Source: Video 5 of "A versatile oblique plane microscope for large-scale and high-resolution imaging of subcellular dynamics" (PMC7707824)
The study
The authors build a single-objective light-sheet microscope, in which a tilted sheet of light is launched through the same objective that collects the fluorescence, and try it on many kinds of living and fixed samples.

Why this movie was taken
It is one of the tests on live cultured cells, here of the cell membrane. The cells are MV3 human melanoma cells on glass, with no drug or other treatment described. They express a HaloTag fused to the CAAX membrane-targeting domain of KRas, labelled with Oregon Green, so brightness reports where the membrane marker is. There is one greyscale panel with two cells largely in view. The related still figure, with the same label and 150 timepoints, is a maximum intensity projection, so this view is probably also a volume flattened into one image; the paper's corresponding figure data were deconvolved. Volumes are 1.09 s apart; the printed clock runs from 0 to 162 s. Scale bar 10 µm.

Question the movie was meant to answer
What does the membrane of these cells look like across the cell, and how, if at all, does its shape change over seconds to minutes?

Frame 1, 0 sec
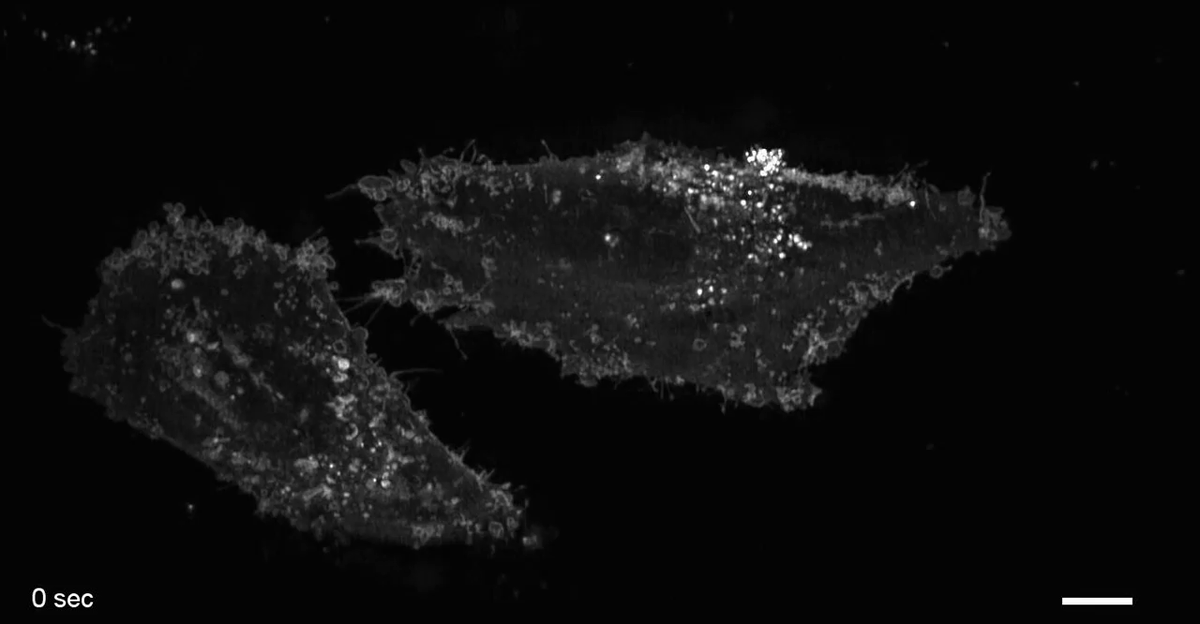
These two MV3 melanoma cells carry a HaloTag on the KRas CAAX tail, whose lipid anchor and positively charged stretch normally hold it on the inner face of the plasma membrane, so the label traces the cell's outer boundary and any folds in it. Under that membrane lies a contractile actomyosin cortex, unlabelled here. In other blebbing cells, internal pressure pushes membrane off the cortex into a rounded bleb within seconds, then actin reassembles beneath it and myosin pulls it back over a minute or so. A volume about every second should catch such cycles.

At the start both cells are spread and elongated, and their membrane is far from smooth. Small ring-like outlines, probably blebs, crowd the margins, most densely at the lower-left cell's broad upper end and at the ends of its neighbour. Fine filopodia or retraction fibres project between them, several from the neighbour's near end into the gap.

Intense puncta gather in part of each cell, probably endosomes or lysosomes that hold marker, though in a flattened volume some could lie on the surface. The brightest cluster bulges at the neighbour's upper edge and could be vesicles or attached membrane debris. One frame cannot show which protrusions are growing or retracting.

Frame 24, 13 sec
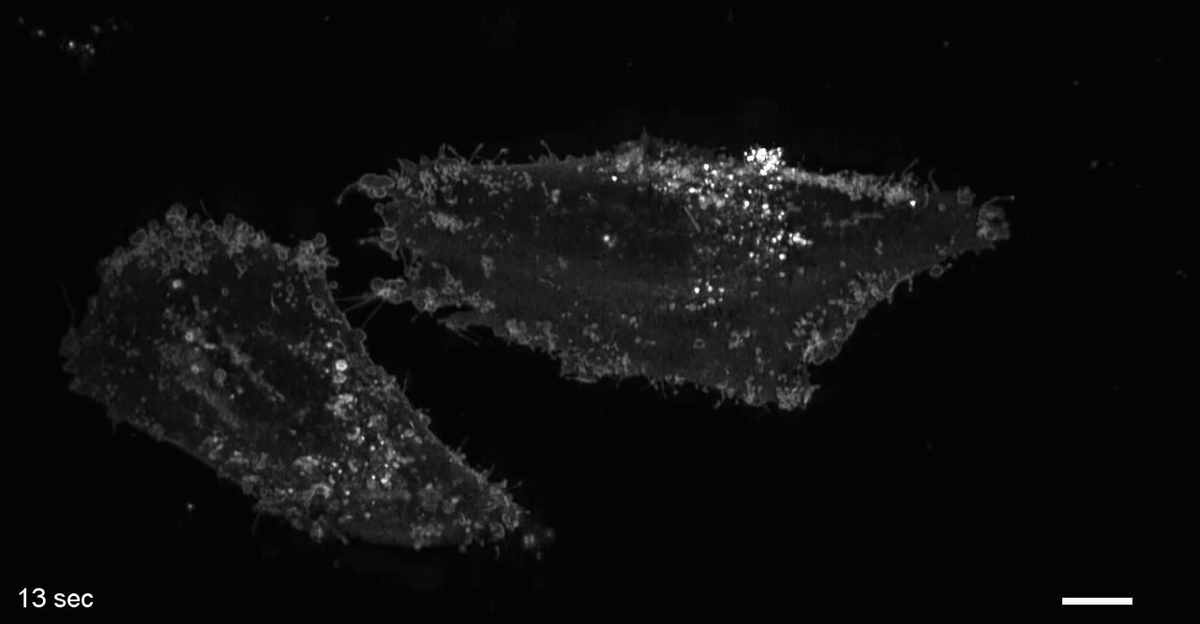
Thin protrusions are the fastest-moving part of the membrane here, while the cell bodies hold still. A roughly 8 µm filament on the lower-left cell's gap-facing margin points outward at the start, folds down along that margin by 2 s and is no longer distinguishable by 4 s. Filopodia in other cells usually retract at well under 1 µm/s, so this one probably swung and lay down against the cell rather than being wound in by actin disassembly. The fibre at the neighbour's far tip also bends, from upright to nearly sideways. Both behave like flexible, unanchored tubes, moved by thermal motion, fluid or forces at their base.

The straight fibres spanning toward the lower-left cell largely persist, which suggests they are held at both ends, though contact is unproven.

The round bulge beside that gap also lasts all 13 s. No complete bleb cycle is evident, so many rings may be long-lived or slow. The bright puncta mostly keep their arrangement, with little sign of long-range transport.

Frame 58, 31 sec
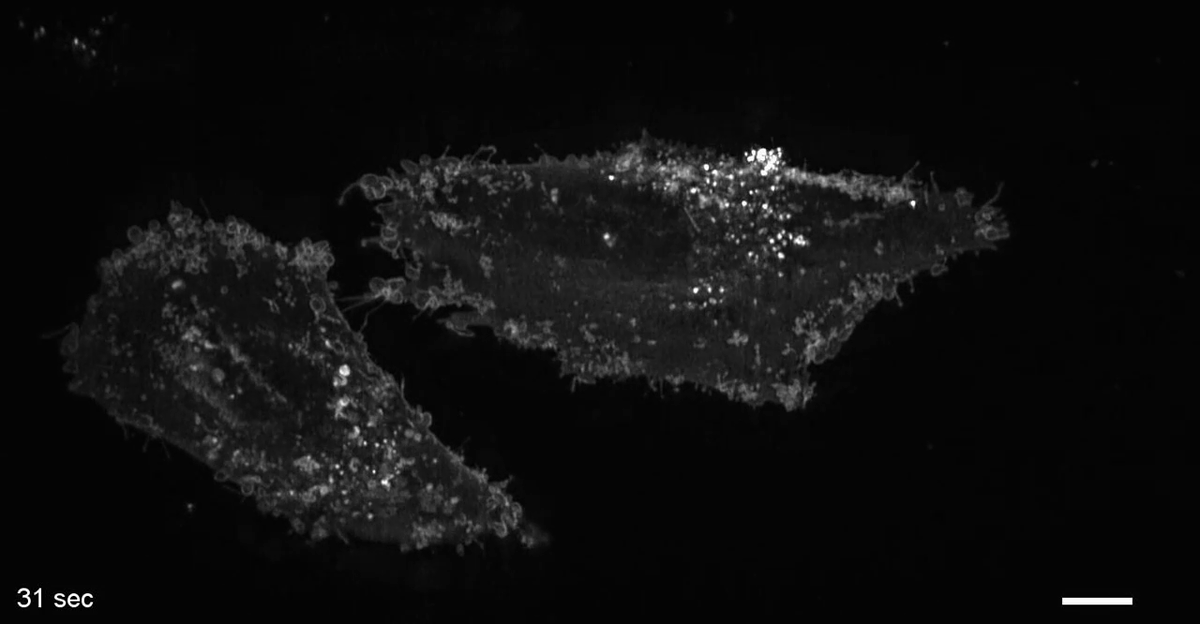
The membrane remodels locally over these 18 s, with both blunt bulges and thin fibres changing while the cell bodies hold their shape. On the lower-left cell's gap-facing margin, a round bulge still present at 18 s shrinks to a small nub by about 24 s, as a bleb would if the cortex pulled it in. Farther toward the narrow end, another roughly 2 µm bulge stands out by 18 s and remains at 31 s. These could be the two halves of a bleb cycle seen at separate sites, so not every ring is long-lived; without an actin or myosin label, the driving force is inferred.

One of the fibres from the neighbour's near end already ended beside the first bulge. As that bulge shrinks, the fibre changes from straight to bent and then kinked, while its end stays at the margin. It therefore looks slack but still attached, though a flattened view cannot prove contact. The other two spanning fibres stay straight. The neighbour's far-tip fibre swings back upright, and a filament on the gap-facing margin juts out at 16 s but not at 18 s, supporting flexible pivoting.

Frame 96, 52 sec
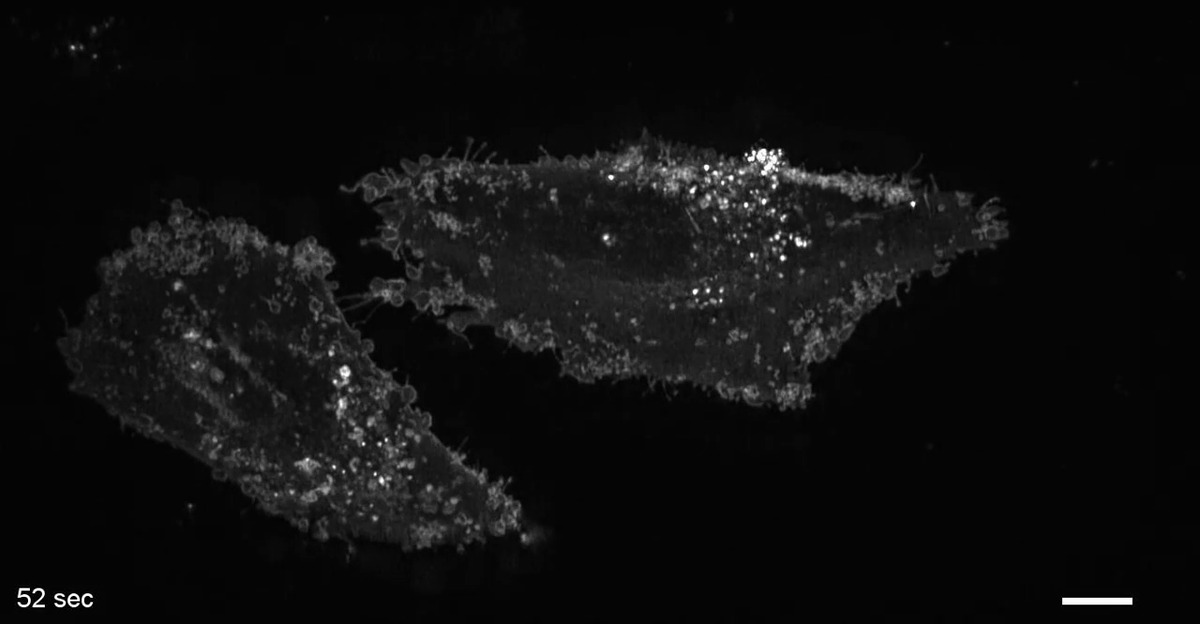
The lower-left cell pushes out new blebs along its gap-facing margin faster than it clears old ones. Between about 36 and 41 s a rounded bulge rises roughly 1.5 µm at the base of a short filament there, reaches about 2 µm across, and is still round at 52 s. Fast expansion followed by a longer plateau fits pressure inflating membrane locally freed from the cortex. The bulge present since 18 s persists just beside it, so a bleb here can last over 30 s, and retraction, probably limited by actin and myosin rebuilding beneath the membrane, is the slower phase. Nearer the kinked fibre, another bulge grows more slowly from about 36 s and stands out as a round lobe by 50 s.

That fibre still runs to the margin at 52 s, bent and faint near its end, so this attachment outlasts the bulge it first met. The straighter fibres remain too. A filament at the lower-left cell's outer edge swings from sideways to upright, again suggesting pivoting about a fixed base. Bodies and bright puncta stay largely in place, so remodelling remains local to the surface.

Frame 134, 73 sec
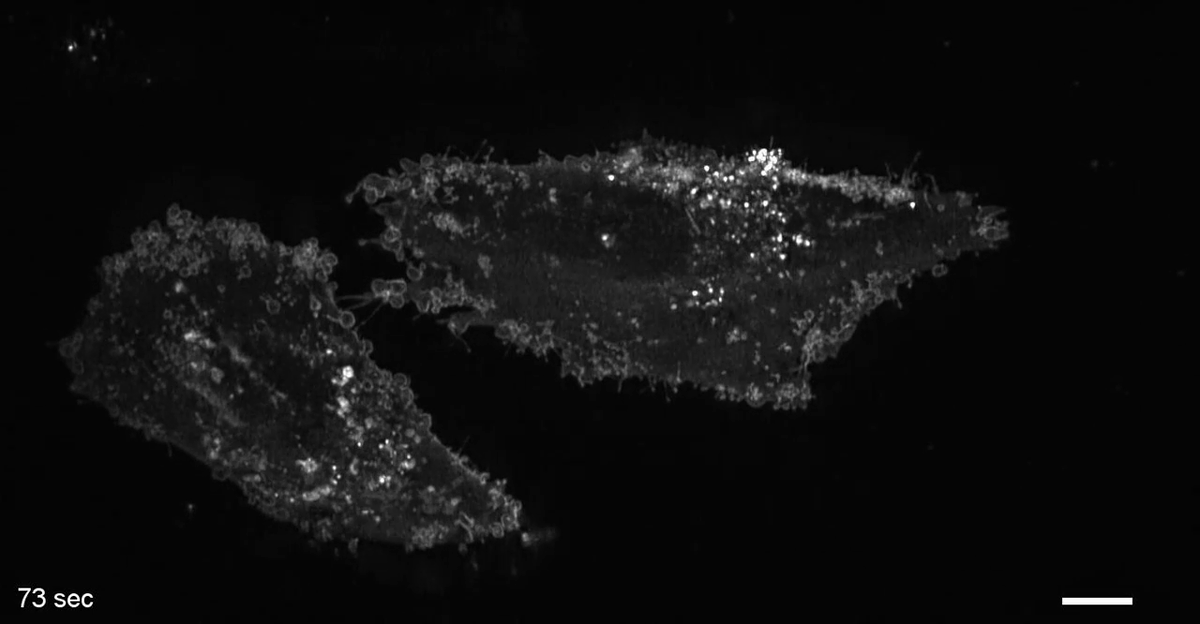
The lower-left cell's bleb at one site breaks up rather than simply deflating, while new blebs start on either side of an intact stretch of margin. The bulge that rose at 36 to 41 s loses its single round outline between about 55 and 62 s, and smaller, closely packed rings occupy its place by 73 s. The margin there still stands over 2 µm out, only slightly lower than at its peak, so most of the membrane has not been drawn back. Partial cortex repair that folds or subdivides the bleb would look like this, though overlapping small blebs would too. The older neighbouring bulge still stands after more than 50 s, so bleb lifetimes vary widely within one margin.

Right beside the broken-up bleb, a new lobe begins to swell at about 66 s and is clearly rounded by 73 s. Closer to the spanning fibres, another rounded bleb emerges between about 62 and 69 s and remains at 73 s. Its fibre-side position may be chance; nothing shows that pulling caused it.

The neighbour's near end also carries larger, clearer round bulges, so both cells are blebbing. The cell bodies hold, and so do the fibres spanning the gap.

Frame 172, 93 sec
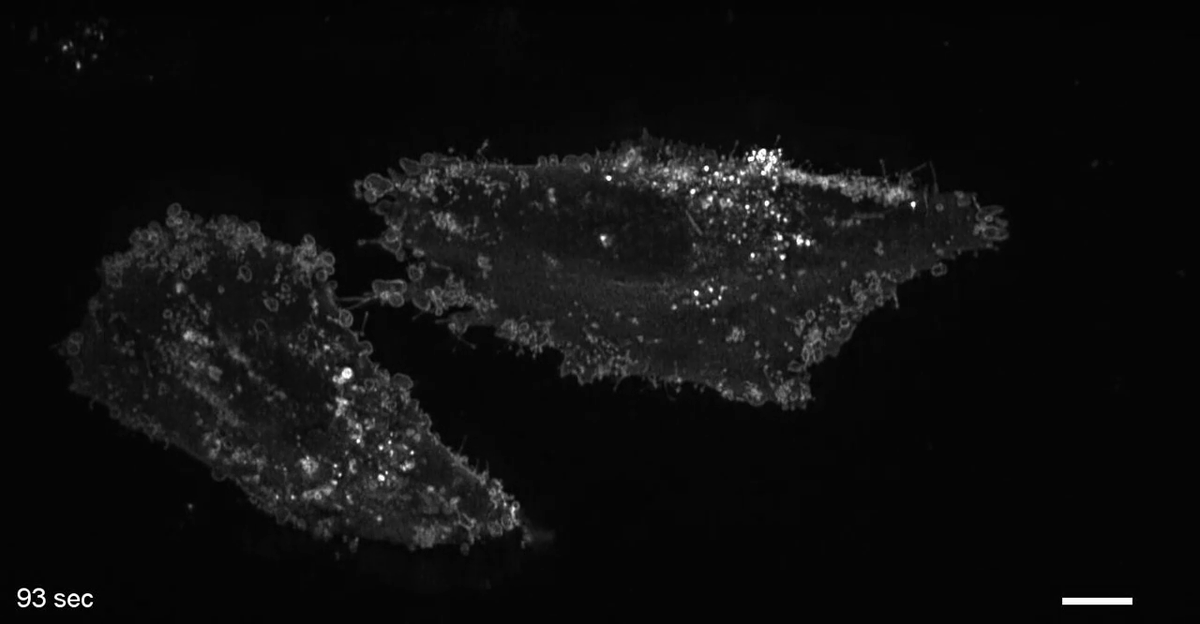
The contact between the two cells is changing: one of the long-lived spanning fibres no longer bridges the gap. The diagonal fibre, bent earlier, is drawn straight by about 87 s and still spans at 92 s. One volume later, at 93 s, only a brighter filament about 3 µm long, roughly half the visible span, stands on the lower-left cell's margin. Straightening before release suggests the fibre came under tension, and a shorter, brighter remnant fits a membrane tube that recoiled after letting go or breaking nearer the neighbour. Tilting out of the plane could also shorten it in projection. The two other fibres still span, so attachments fail one at a time, and neither cell shifts noticeably.

Blebbing continues. The 62 to 69 s bleb persists for over 20 s, and the lobe that began at about 66 s swells into a broad dome standing about 3 µm out, its peak by 80 to 84 s. In the neighbour, a small ring becomes distinct near its far lower margin, probably another bleb. A filament with a swollen tip at the neighbour's upper near corner pivots and folds against the bulges there between about 80 and 84 s, so that corner is not retracting.

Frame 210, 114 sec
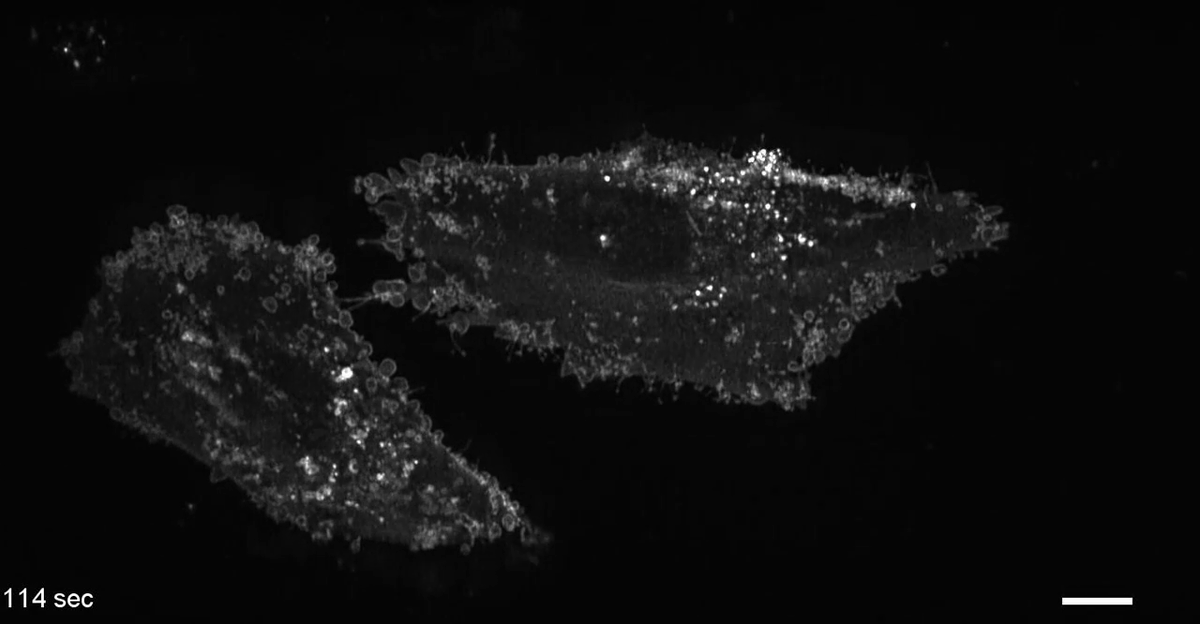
The lower-left cell inflates another bleb beside the broad dome while the dome itself begins to sink. The dome stood about 3 µm out at its peak and is down to roughly 2.3 µm by 110 s. On its fibre side, a small bump present by 97 s rises steadily, and by 114 s a nearly complete ring about 2.4 µm across stands on a narrow base. That expansion of some 15 to 20 s is within the 10 to 30 s described for blebs in other cells (PMC4632591). It is the third bleb in a row, after those from 36 and 66 s, to arise 2 to 4 µm farther along the margin toward the fibres. Cortex weakened by one bleb may give way next door, but three events could be coincidence.

The 62 to 69 s bleb is still round after more than 45 s. The released filament leans over, hooks at about 104 s, curls to a stub by 106 to 108 s and briefly extends again near 111 s. Filopodia elsewhere coil when their actin core twists (PMC8960877), but passive folding of a slack tube is equally possible. Two smooth fibres still span the gap. A filament becomes visible at the dome's base from about 97 s, and at the neighbour's lower margin another begins to swing down into the gap. The bodies and most bright puncta hold their places.

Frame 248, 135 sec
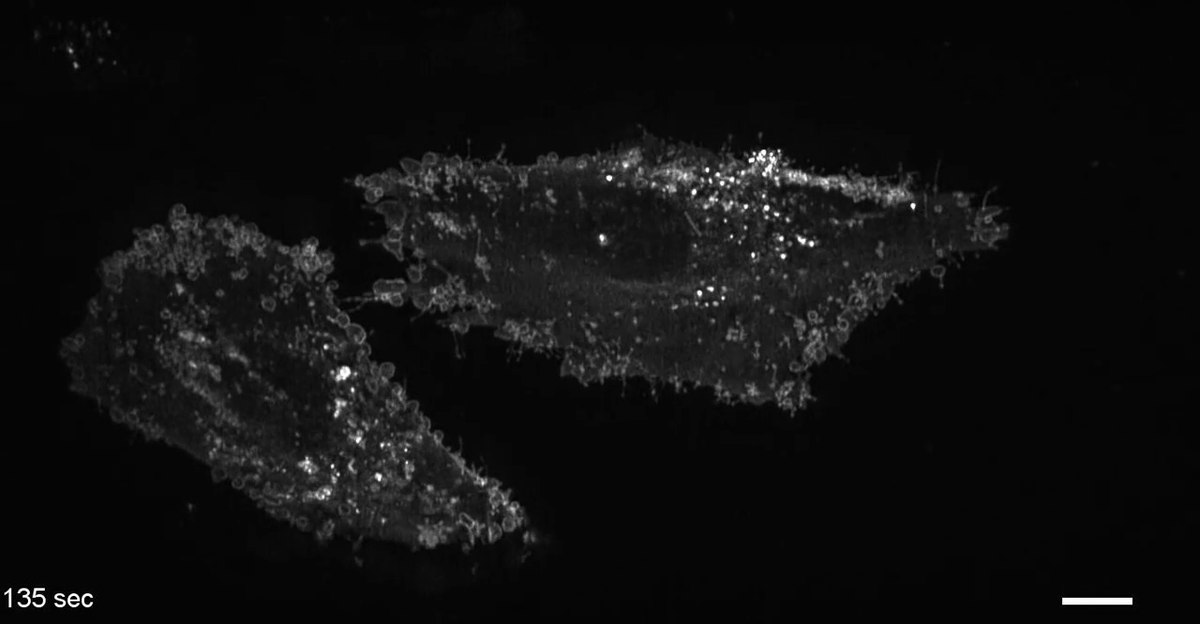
The two remaining fibres between the cells change from smooth threads into strings of beads. Both are even along their length at 114 s, unevenly bright by about 119 s and clearly beaded by 123 to 131 s, while still reaching across or nearly across the gap. Membrane tubes can bead when tension, membrane composition or curvature-inducing proteins change (PMC7018976), and loss of an internal actin core could also allow it. The marker cannot tell these apart, but a shared change in both fibres suggests a common cause.

The lower-left cell also finishes drawing in most of one bleb. The broad dome that began at about 66 s sinks from roughly 2.3 to 1.3 µm and is nearly level by 135 s, leaving a bright, folded patch. Rising in under 20 s and clearing over about 50 s, it is the best bleb cycle so far, at a pace expected of cortical repair. Next to the 62 to 69 s bleb, a small bulge swells between about 117 and 124 s into a round bleb, about 2.5 µm across by 135 s. The bleb from 97 to 114 s remains a closed ring but has begun to settle.

Filaments keep pivoting: the neighbour's far-tip fibre stands upright by 131 s, and a rod about 4 µm long over its near end swings upright. Neither cell body moves.

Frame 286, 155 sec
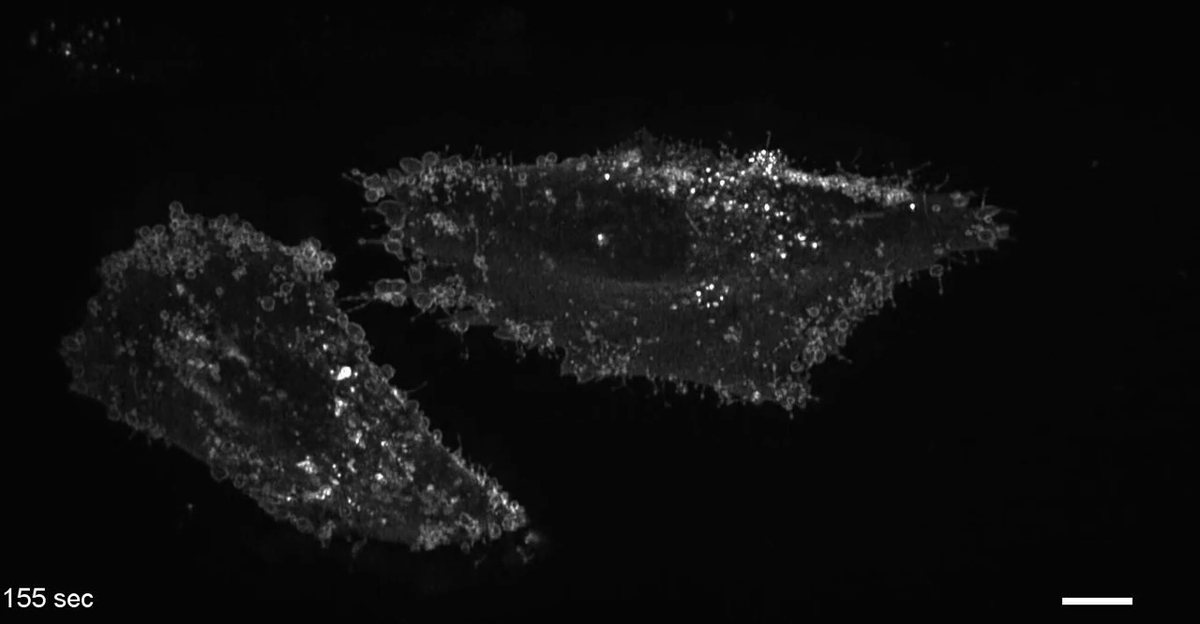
The lower-left cell is slowly drawing membrane back at two sites along its gap-facing margin. Where the broad dome stood, the outline is flat by about 145 s. The bleb that rose from 97 to 114 s is still a ring, but its height falls from about 2.1 to 1.6 µm, and a pointed corner appears on its outline. Gradual shrinkage over tens of seconds fits actin and myosin rebuilding beneath the membrane, though neither is labelled. Nearer the spanning fibres, the bleb from 62 to 69 s has lasted over 85 s and is now narrower, while its partner from 117 to 124 s stays inflated. Retraction therefore proceeds bleb by bleb rather than across the whole margin.

The filament at the base of the former dome pivots through a wide arc: upright at 135 s, sideways at 144 s, folded down near 147 s, and out into the gap again from 149 s. Its visible length changes little when extended, which supports pivoting over growth. The neighbour's hanging filaments also shift but remain in view. The fibres between the cells stay beaded, so that change was not a brief fluctuation, and both bodies hold still.

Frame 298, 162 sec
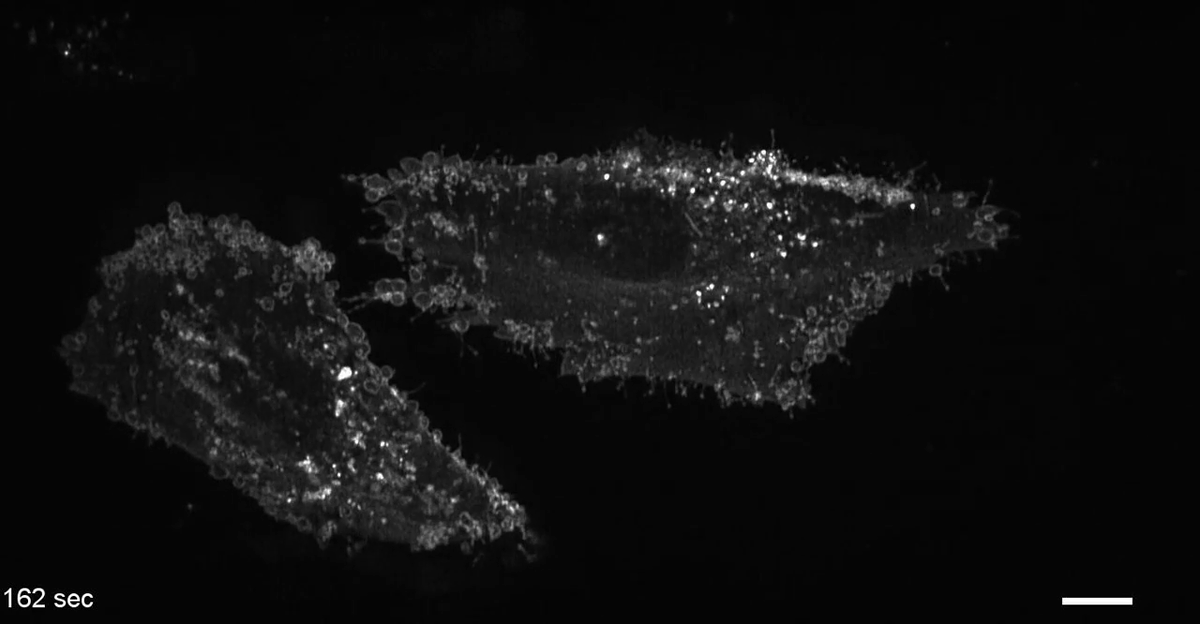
Over these last 7 s the membrane's larger features mostly hold, so most blebs change little on this timescale. Both blebs beside the fibres reaching into the gap remain inflated, the older for over 90 s, while the bleb from 97 to 114 s is still slowly shrinking, to about 1.5 µm high. The lower-left cell thus ends with blebs at different stages side by side, as expected if each patch of cortex is repaired separately. The fibres in the gap remain beaded. Thin filaments at the neighbour's far tip and margins still shift slightly, probably by pivoting.

In the neighbour, puncta crowd beside a dark oval, probably the nucleus, which excludes marker-bearing organelles. A small arc of puncta below it keeps its pattern, as expected for endosomes or lysosomes that are tethered or moving little, though their identity is unproven.

Across the 162 s, filaments changed position within seconds, blebs rose over roughly 5 to 20 s, and they took tens of seconds to clear or outlasted the movie, while both cell bodies stayed spread. Shape change was therefore local to the surface, with no visible migration.

